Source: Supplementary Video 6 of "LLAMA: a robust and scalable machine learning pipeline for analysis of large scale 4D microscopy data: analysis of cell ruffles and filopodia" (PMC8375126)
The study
The authors film living RAW264.7 macrophages by lattice light sheet microscopy and build software that sorts each voxel into a class, then separates and tracks cell surface projections.

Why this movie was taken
It is one of three examples from ten ruffling events sampled at random in a sample treated with LPS (bacterial lipopolysaccharide). A computer filter had picked events in which, at some time, two filopodia or "tent poles" (filopodia-like rods within ruffles) touch a prominent ruffle. Left: the lattice light sheet image in grey; cells carry Lifeact, which labels actin. Right: the matching segmentation probability map, same view: cell body green, ruffle blue, filopodia/tent pole red, background black; mixed colours mean uncertain class. Both are 3D views captured from the LLAMA visualiser. 37 frames, about 5.3 s apart, clock 0 to 189 s. No scale bar.

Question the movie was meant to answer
Where does the ruffle come from, when and where do tent poles appear relative to it, and what do both do over time?

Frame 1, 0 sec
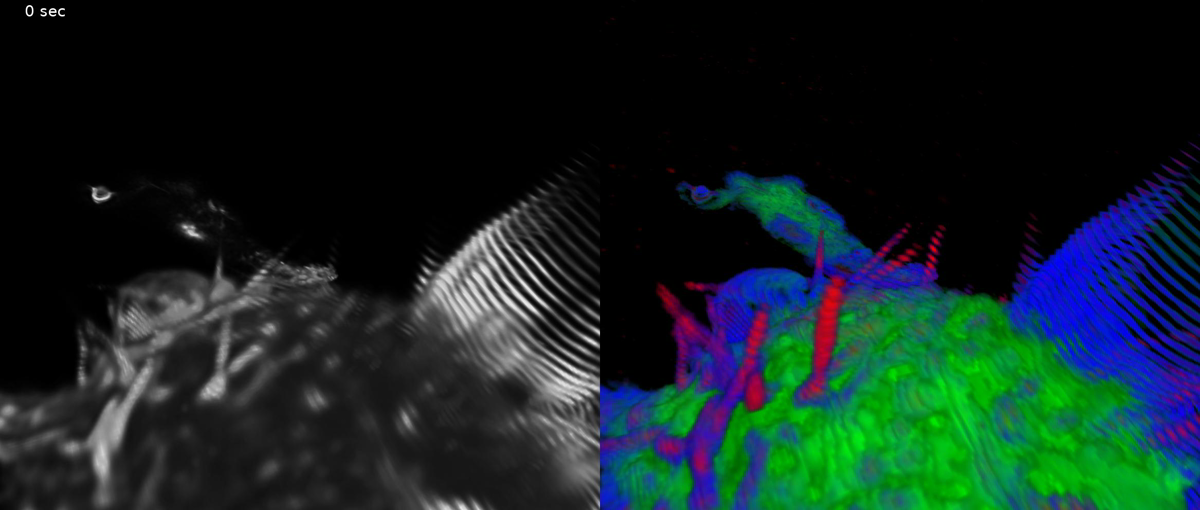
This is the surface of an LPS-activated macrophage, a cell that continually pushes out actin-filled membrane to sample its surroundings. In macrophages generally, Rac and Arp2/3 drive branched actin assembly that lifts thin sheets (ruffles), while bundled parallel filaments make the stiff rods of filopodia and tent poles. Ruffles can fold over and close into macropinosomes, which take up fluid. Earlier work on LPS-treated RAW264.7 cells proposed that tent poles hold up the sheet and twist to close it, but primary macrophages make macropinosomes without visible tent poles (PMC8355319). LPS increases this activity. Lifeact reports where filamentous actin lies, and the class map estimates which structure each voxel belongs to; the test is whether rods precede, accompany or follow the ruffle.

The cell is already active at time zero. A broad, actin-rich sheet stands off one flank and runs out of view, confidently classed as ruffle; its regular stripes are probably gaps between optical slices, not actin ribs. On the opposite shoulder, several rods cluster around a smaller, curved sheet, some with mixed rod and ruffle class at their bases. A little apart, one rod stands on the bare cell surface with a small foot and low actin ridges beside it, but no sheet. The rest of the surface is dim with scattered actin puncta. A faint strand beyond it, ending in a bright ring, could be a thin cell process or shed membrane. The order of assembly cannot yet be read.

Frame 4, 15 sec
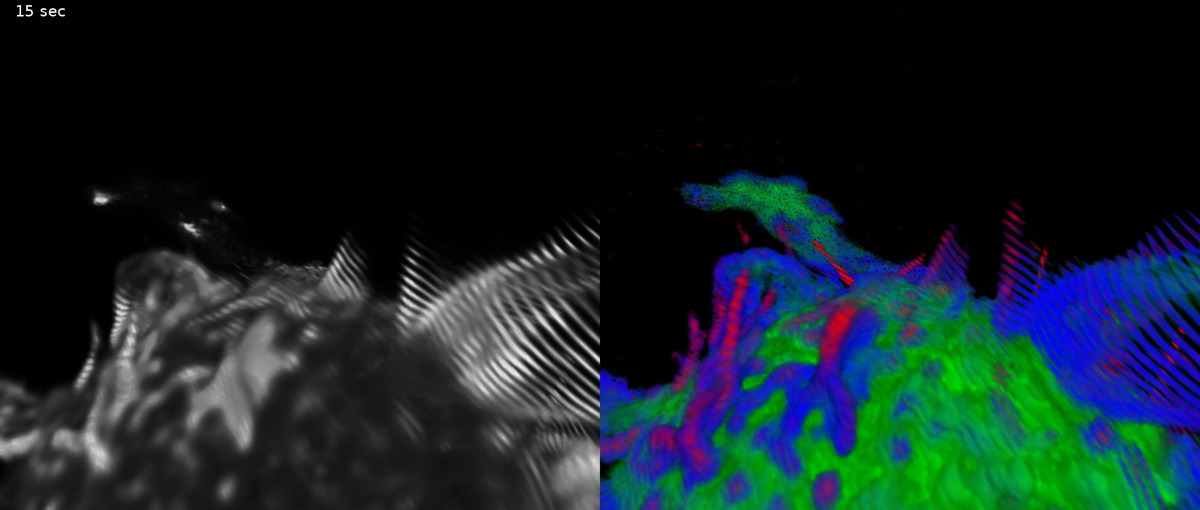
The macrophage is now building sheets beside rods that were already standing. On the shoulder, the lone rod seen at time zero widens at its foot, which becomes a triangular web by 10 s. At the same time a low actin ridge lying against the rod, already visible at time zero, thickens into a small curved sheet; by 15 s the two have merged into one broad, Lifeact-rich veil. The class map turns to ruffle around the rod's lower part and along its side while the upper part stays filopodium/tent pole. At the cell's profile, two more rods gain triangular webs, one of them filling the gap to the large ruffle. So at these sites rods precede sheet, although the founding veil also draws on a ridge of the cell surface next to the rod, and a narrow sheet seen edge-on could pass for a rod.

Probably Arp2/3-driven branched actin is growing out at the rod's base and along the ridge and carrying membrane up; neither Arp2/3 nor membrane is labelled, so this is inference. The curved sheet on the shoulder also broadens, with rods embedded in it. The large flank ruffle instead lowers its free edge, probably by folding or retracting; no closure is visible.

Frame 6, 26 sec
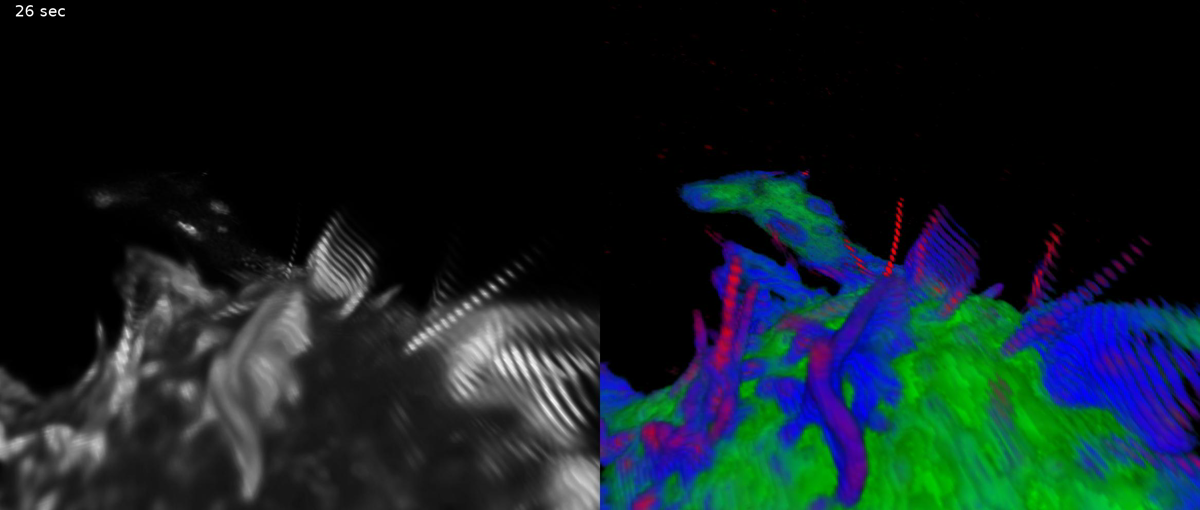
The macrophage now develops its projections along different paths. On the shoulder, the young veil keeps growing into a tall, folded ruffle, with a ridge running down its length. The former rod region shifts from confident filopodium/tent pole to mixed and ruffle classes, so the rod is probably being embedded in the sheet, though a thickened fold would look similar. The neighbouring web on the profile also broadens, with mixed rod class still along one edge. Both extend the rod-then-sheet order.

Beside the flank ruffle, a rod swings from nearly upright to leaning steeply over the sheet within about 11 s. The web that filled this gap at 15 s largely disappears, so that link was transient or has turned edge-on; a second rod becomes distinct behind it. The ruffle's edge sinks further and its near end rounds into a Lifeact-rich lobe, suggesting curling, perhaps with the rod dragged along. A thin, Lifeact-poor filopodium also now stands at the crest. No closure is visible.

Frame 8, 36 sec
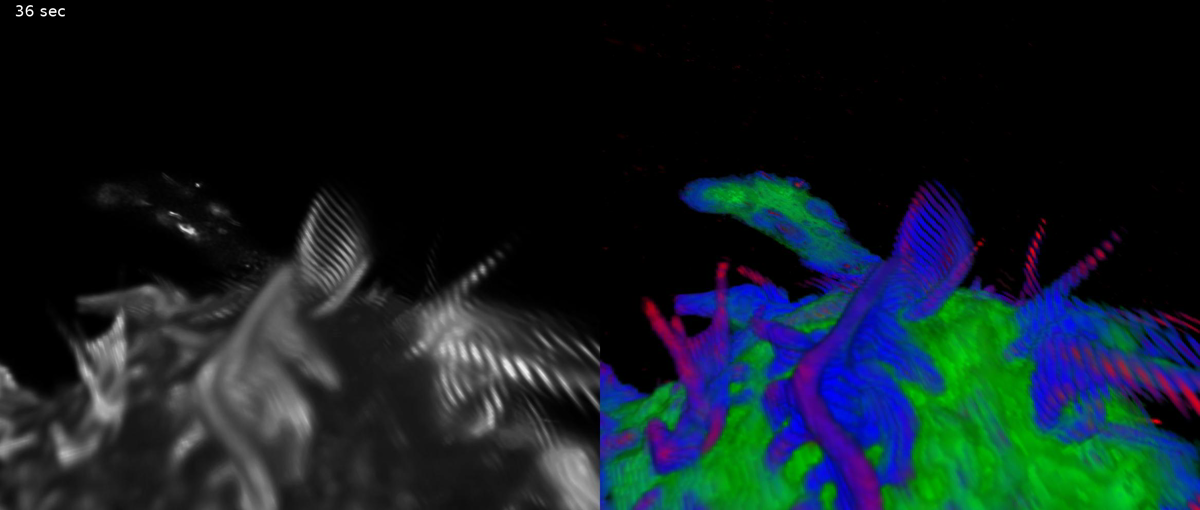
The macrophage is now remodelling its sheets in opposite directions. The large flank ruffle breaks from a broad sheet into a narrower strut, along which a Lifeact-rich ridge changes from ruffle to mixed and tent-pole class. Its near end hooks inward by 31 s, then looks ragged rather than sealed. Loss of the surrounding sheet probably exposes a bundle already inside it, though new bundling or a tight fold would look similar. So rods can also become distinct after the sheet. The leaning rod stops tilting; its base turns ruffle class and joins the sheet, while its tip stays rod-like.

On the shoulder, the young ruffle lengthens and sends flaps sideways over the cell body, suggesting continued branched-actin growth. The crest web grows taller and gains a slim rod that ends up along its edge, tip protruding. At the outer shoulder, two rods that stood side by side splay apart by 31 s with a gap between them, and by 36 s a small web spans the gap: sheet strung between two existing poles, the clearest rod-then-sheet step so far. The older curved sheet behind them collapses to a low flap. The thin crest filopodium is gone, retracted or absorbed.

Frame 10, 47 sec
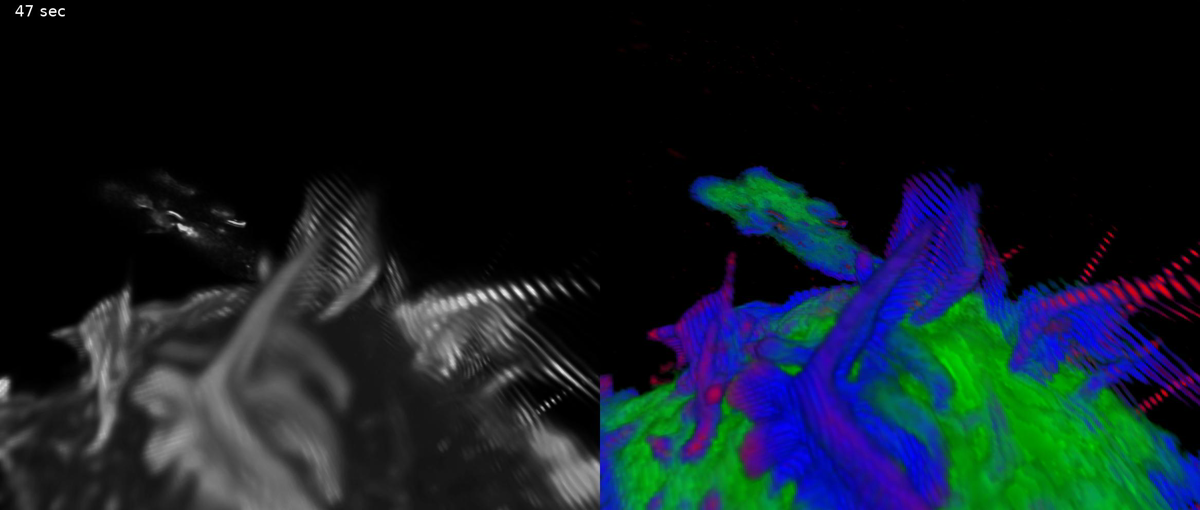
The macrophage is now reorienting a sheet together with its rod. On the flank, the Lifeact-rich ridge swings from sloping down along the cell to projecting outward and slightly up, ending as a confident tent pole along the ruffle's upper margin. A sheet now fans out below it, while ruffle clears from the cell body beneath. Bundle and sheet probably pivot as one, with branched actin refilling the web, so the earlier narrowing was not simple collapse. The leaning rod swings back upright by 42 s and may become the web standing beside the crest sheet; a slim rod persists nearby.

The shoulder ruffle grows a lobed fan on its other side, so its ridge now carries flaps both ways, consistent with a central support. Tent-pole class on the fan's rim may only mark thickened edges. At the outer shoulder, the small web between the two splayed rods fills out by 42 s into a full sheet that stretches across the pair and turns largely to ruffle class. The inner rod's tip still projects above it, while the outer rod shortens or is taken into its edge, so this is a tent-pole ruffle in the strict sense. No closure is visible.

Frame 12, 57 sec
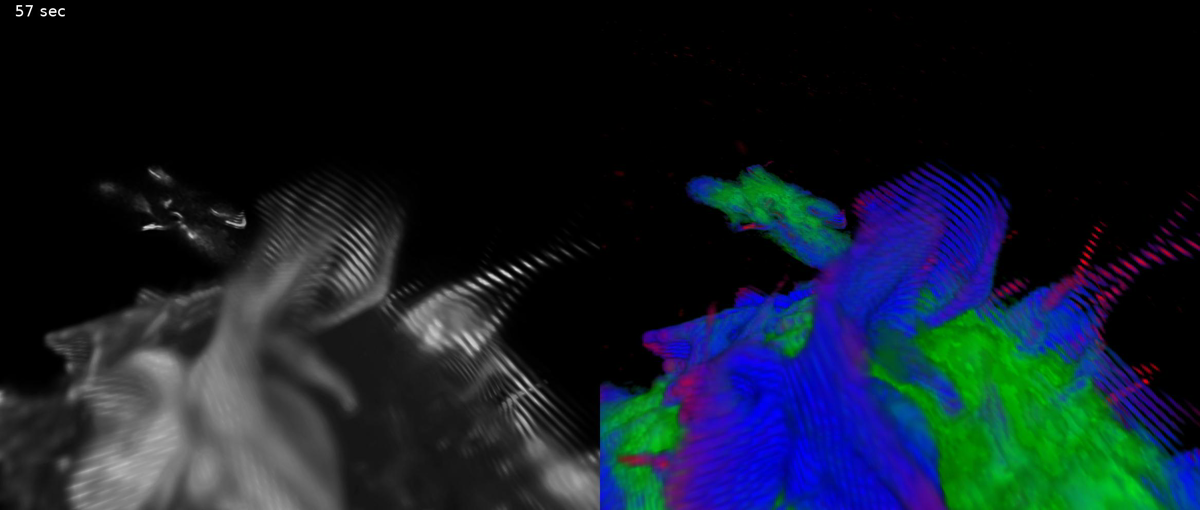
The macrophage is now concentrating sheet growth on its shoulder while dismantling sheet on the flank. The shoulder ruffle's lobed fan roughly doubles in size and spreads over the cell body, and its outer veil widens into a curved hood that merges visually with the crest web. The central ridge loses its sharp outline as mixed class gives way to ruffle, so the founding rod is probably being buried in, or rebuilt as, branched actin, though a fold opening out would look similar. Hood and crest web could form a cup, but no rim closes.

On the flank, the sheet retreats toward its base. A second rod stands out beneath the first by 52 s, and by 57 s slender rods project from a compact, Lifeact-rich foot with open space below them. Here rods do outlast the sheet, probably because bundles disassemble more slowly than branched actin. At the outer shoulder, the sheet strung between two rods leans with its inner rod and flattens into a low flap by 57 s, the rod itself retracting or being hidden behind the advancing fan. That tent-pole ruffle therefore lasted only about 20 s and shows no sign of having closed.

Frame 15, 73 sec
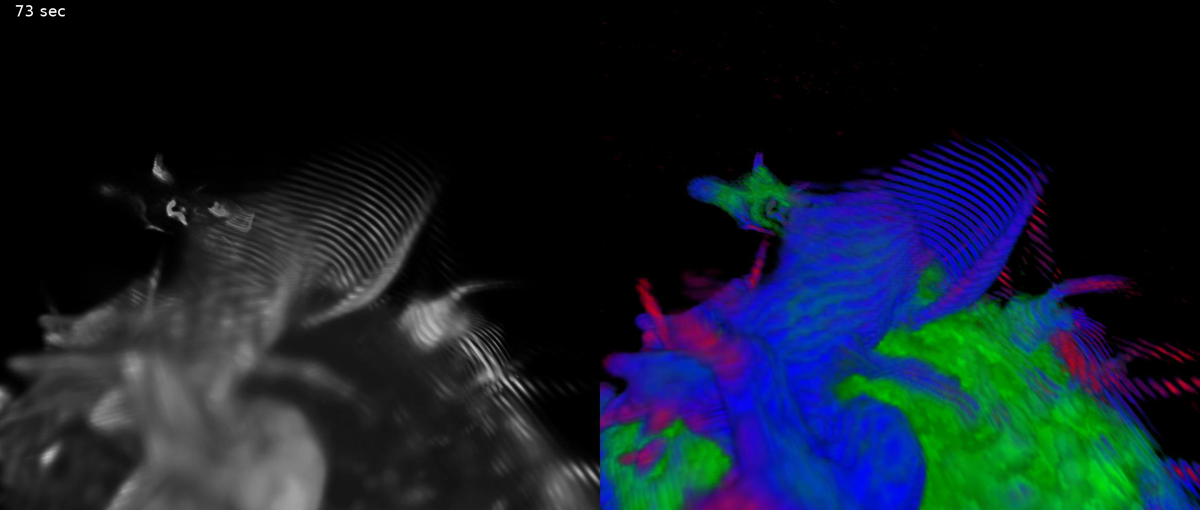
The macrophage now unfurls the shoulder ruffle abruptly. The hood enlarges modestly until 68 s, then within about 5 s opens into a broad veil across the crest and the front of the distant strand; overlap alone does not prove contact. This is probably a fold swinging open, aided by continued branched-actin growth, since so much area appears so quickly.

Before this, tent-pole class reappears midway along the ridge and lengthens as the ridge narrows to a column, suggesting the founding rod was masked within the sheet rather than fully rebuilt as branched actin. By 73 s that signal is gone there, and a thick tent-pole band instead runs from the ridge across the foot of the veil toward the outer shoulder; the bundle may have swung over as the veil opened, but its identity is uncertain. The fan splits from the ridge at 68 s and has mostly drawn back by 73 s, while the opposite flap rounds into a lobe.

Slender rods become distinct along the outer shoulder by 63 s, before the veil arrives. On the flank, the outlasting rods shorten or fade and their foot shrinks, so they persist only briefly. No closure is visible.

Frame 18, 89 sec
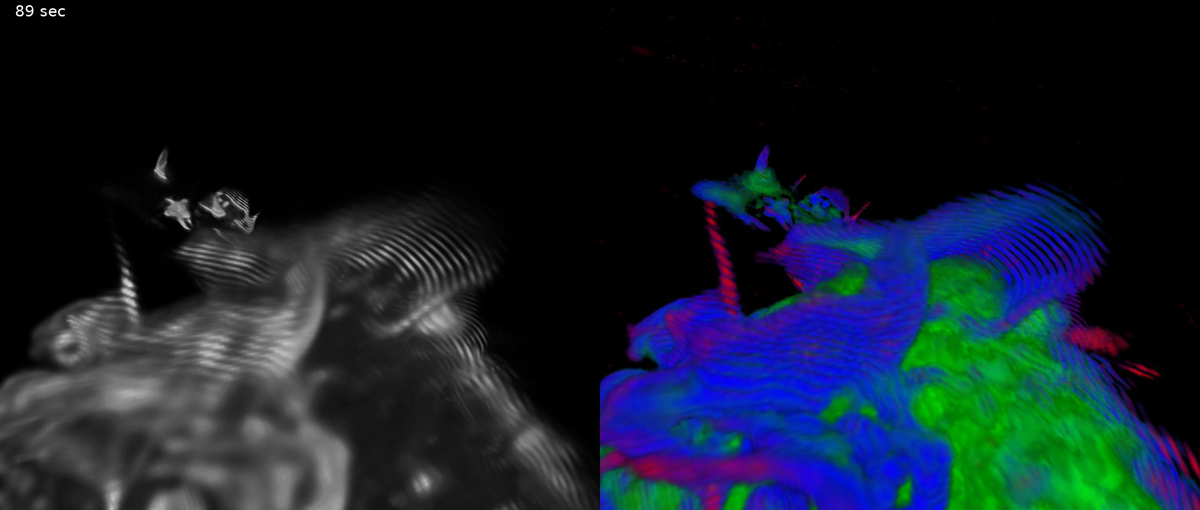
The macrophage now lowers and folds the veil it has just unfurled. Ruffle class covers about two-thirds more of the view at 84 s than at time zero, then begins to fall. The veil stays tall until 78 s, then its top sinks; by 89 s a gap has opened through it, leaving a curved column that runs into the crest sheet. Beyond the gap, a pointed web carries tent-pole class at its tips. The crest sheet bends outward over the flank, bringing its thick, partly tent-pole rim close to the cell surface. Branched actin is probably disassembling at the veil's top while the crest sheet collapses or folds; tilting could contribute.

The slim side flap between the ridge and the crest sheet shrinks to a stub on the cell body and almost disappears, so it is retracted rather than closed. The front lobe breaks into a patchy network, and a tent-pole band becomes continuous across it, another bundle emerging after its sheet.

Near the distant strand, a slim rod becomes longer and brighter by 89 s, through growth or exposure. At the outer shoulder, a small ruffle curls around a Lifeact-poor centre, possibly a macropinocytic cup, but closure cannot be confirmed.

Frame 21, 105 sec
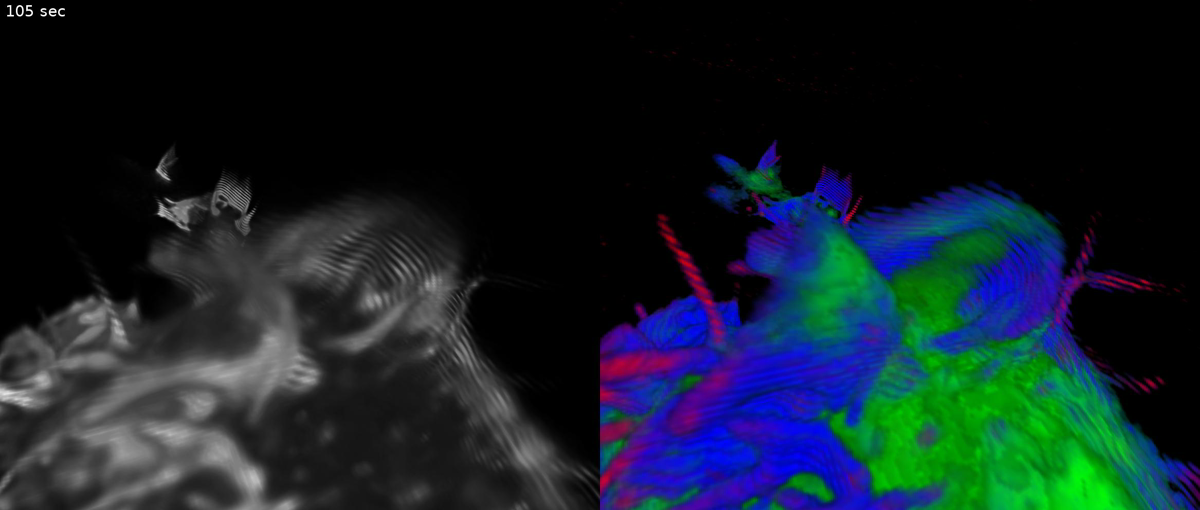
The macrophage now rebuilds the sagging veil. Its curved column sends up a pointed peak by 94 s, which broadens by 99 s and by 105 s fills much of the gap. The refilled area is Lifeact-poor and drifts toward cell-body class, while Lifeact-rich bands frame it below and along the column, so this is probably thin membrane stretched between actin-dense supports rather than cell body. The result is a concave, cup-like surface, but no rim closes.

The slim rod near the distant strand leans outward by 99 s, then swings back by 105 s, still a confident tent pole; it probably pivots at its base as the surrounding sheet moves. The front band thickens at 94 s and curves into an actin-rich arch over a window of bare cell body. By 99 s its tent-pole part has broken into differently angled rod segments, and the arch, now classed mainly as ruffle, sinks by 105 s; it is a support left by the opening lobe or a rim, but not a sealed vacuole. Bundles here reorganise within seconds.

On the flank, rods fan out from a pointed foot beside the crest sheet, suggesting new filopodia. The small outer ruffle spreads into flaps without a clear ring, weakening the macropinocytic-cup reading.

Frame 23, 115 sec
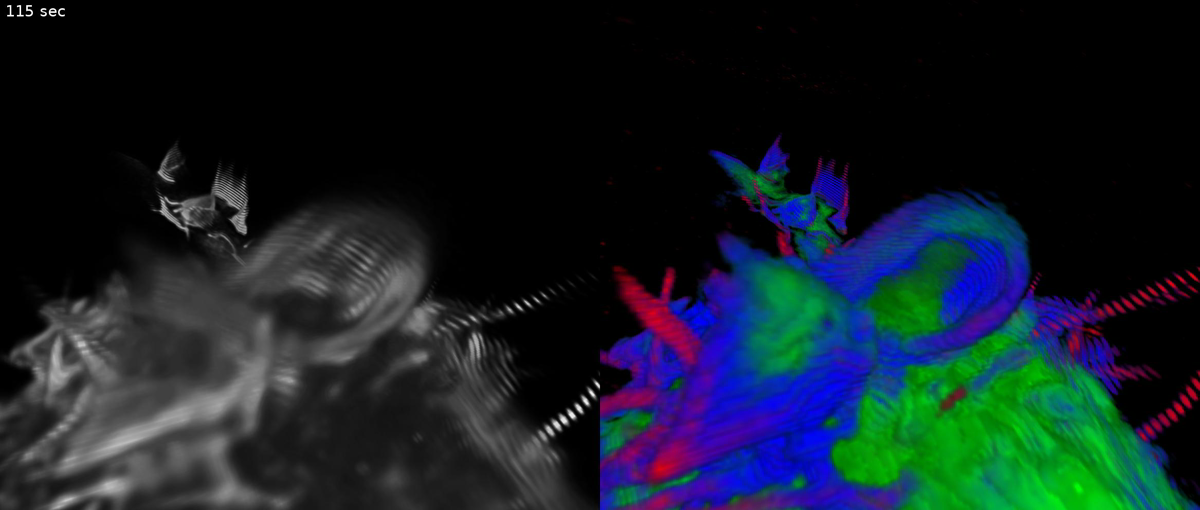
The macrophage is now rounding its crest sheet into a deeper cup while the neighbouring veil subsides. The crest sheet's arch draws in, and its lower rim thickens into a Lifeact-rich curved band with mixed ruffle and tent-pole class, enclosing a basin classed as cell body. This is the clearest cup so far and could precede macropinocytosis, but it stays open. A curved, actin-dense rim can itself look rod-like, so a bundle there is uncertain.

The veil's peak sinks by 115 s, uncovering the strand behind, while its Lifeact-rich lower margin straightens and gains tent-pole class at its outer end.

Rods multiply: their class covers about twice as much of the view at 115 s as at 105 s, mostly on the shoulder. On the flank, two long, bright rods stand out by 115 s, one beside the cup and one lower down. They lengthen so much within about 5 s that swinging into view probably contributes alongside growth. On the bare surface below the cup, a low actin ridge gains a short tent-pole end, so a bundle may be starting away from any sheet. At the outer shoulder, a thick rod rises steeply as the slim rod shortens or is hidden, so rods keep pivoting around established sheets.

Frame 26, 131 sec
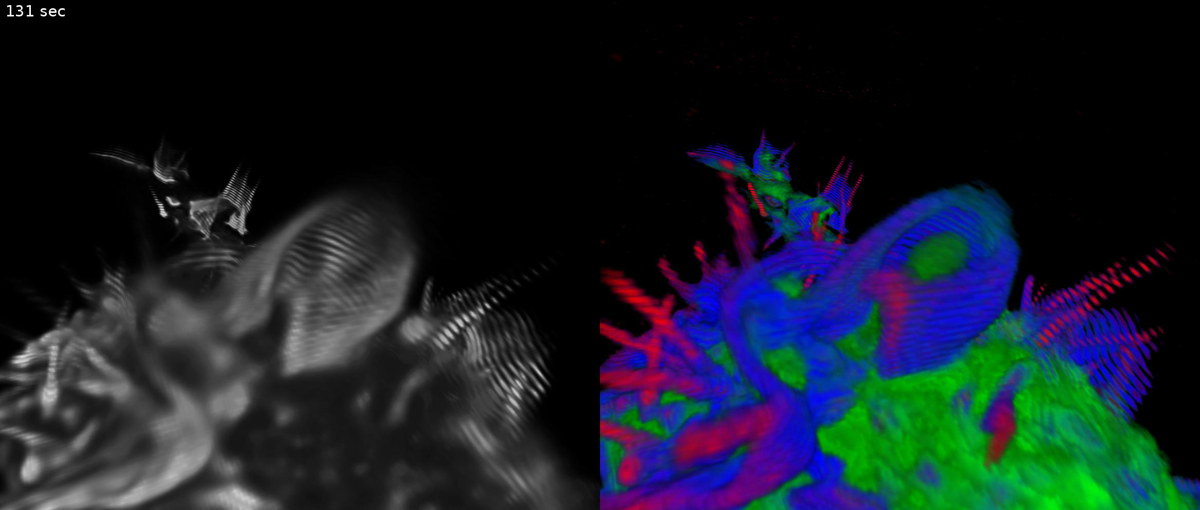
The macrophage now collapses its shoulder veil and, instead of sealing the crest cup, breaks open its rim. The veil's thin centre shrinks at first, then by 131 s much of the sheet has given way to a Lifeact-rich, S-shaped ridge with cell surface visible beside it. A rod rises from its sinking peak, and a thick tent-pole band emerges near its foot. Branched actin is probably being lost or folded inward around longer-lived bundles, though a tight fold could itself be classed as a rod. Rod class now covers about three times the area it did at 105 s, while total ruffle class has hardly changed, so new or newly exposed rods are not simply the remains of lost sheet.

From 126 s the cup's lower rim separates from the veil and becomes a pointed flap with a cleft beside it. Tent-pole class along the new free edge may mark a bundle or a thickened margin. The small enclosed cell-body patch cannot be read as a sealed vacuole, so the case for macropinocytosis weakens here.

On the bare surface below the cup, the short bundle lengthens into a thick rod with no sheet beside it. On the flank, the lower long rod steepens and disappears as a ruffle fan expands below the rods beside the cup. This fits rod-then-sheet growth, although rotation could expose the fan.

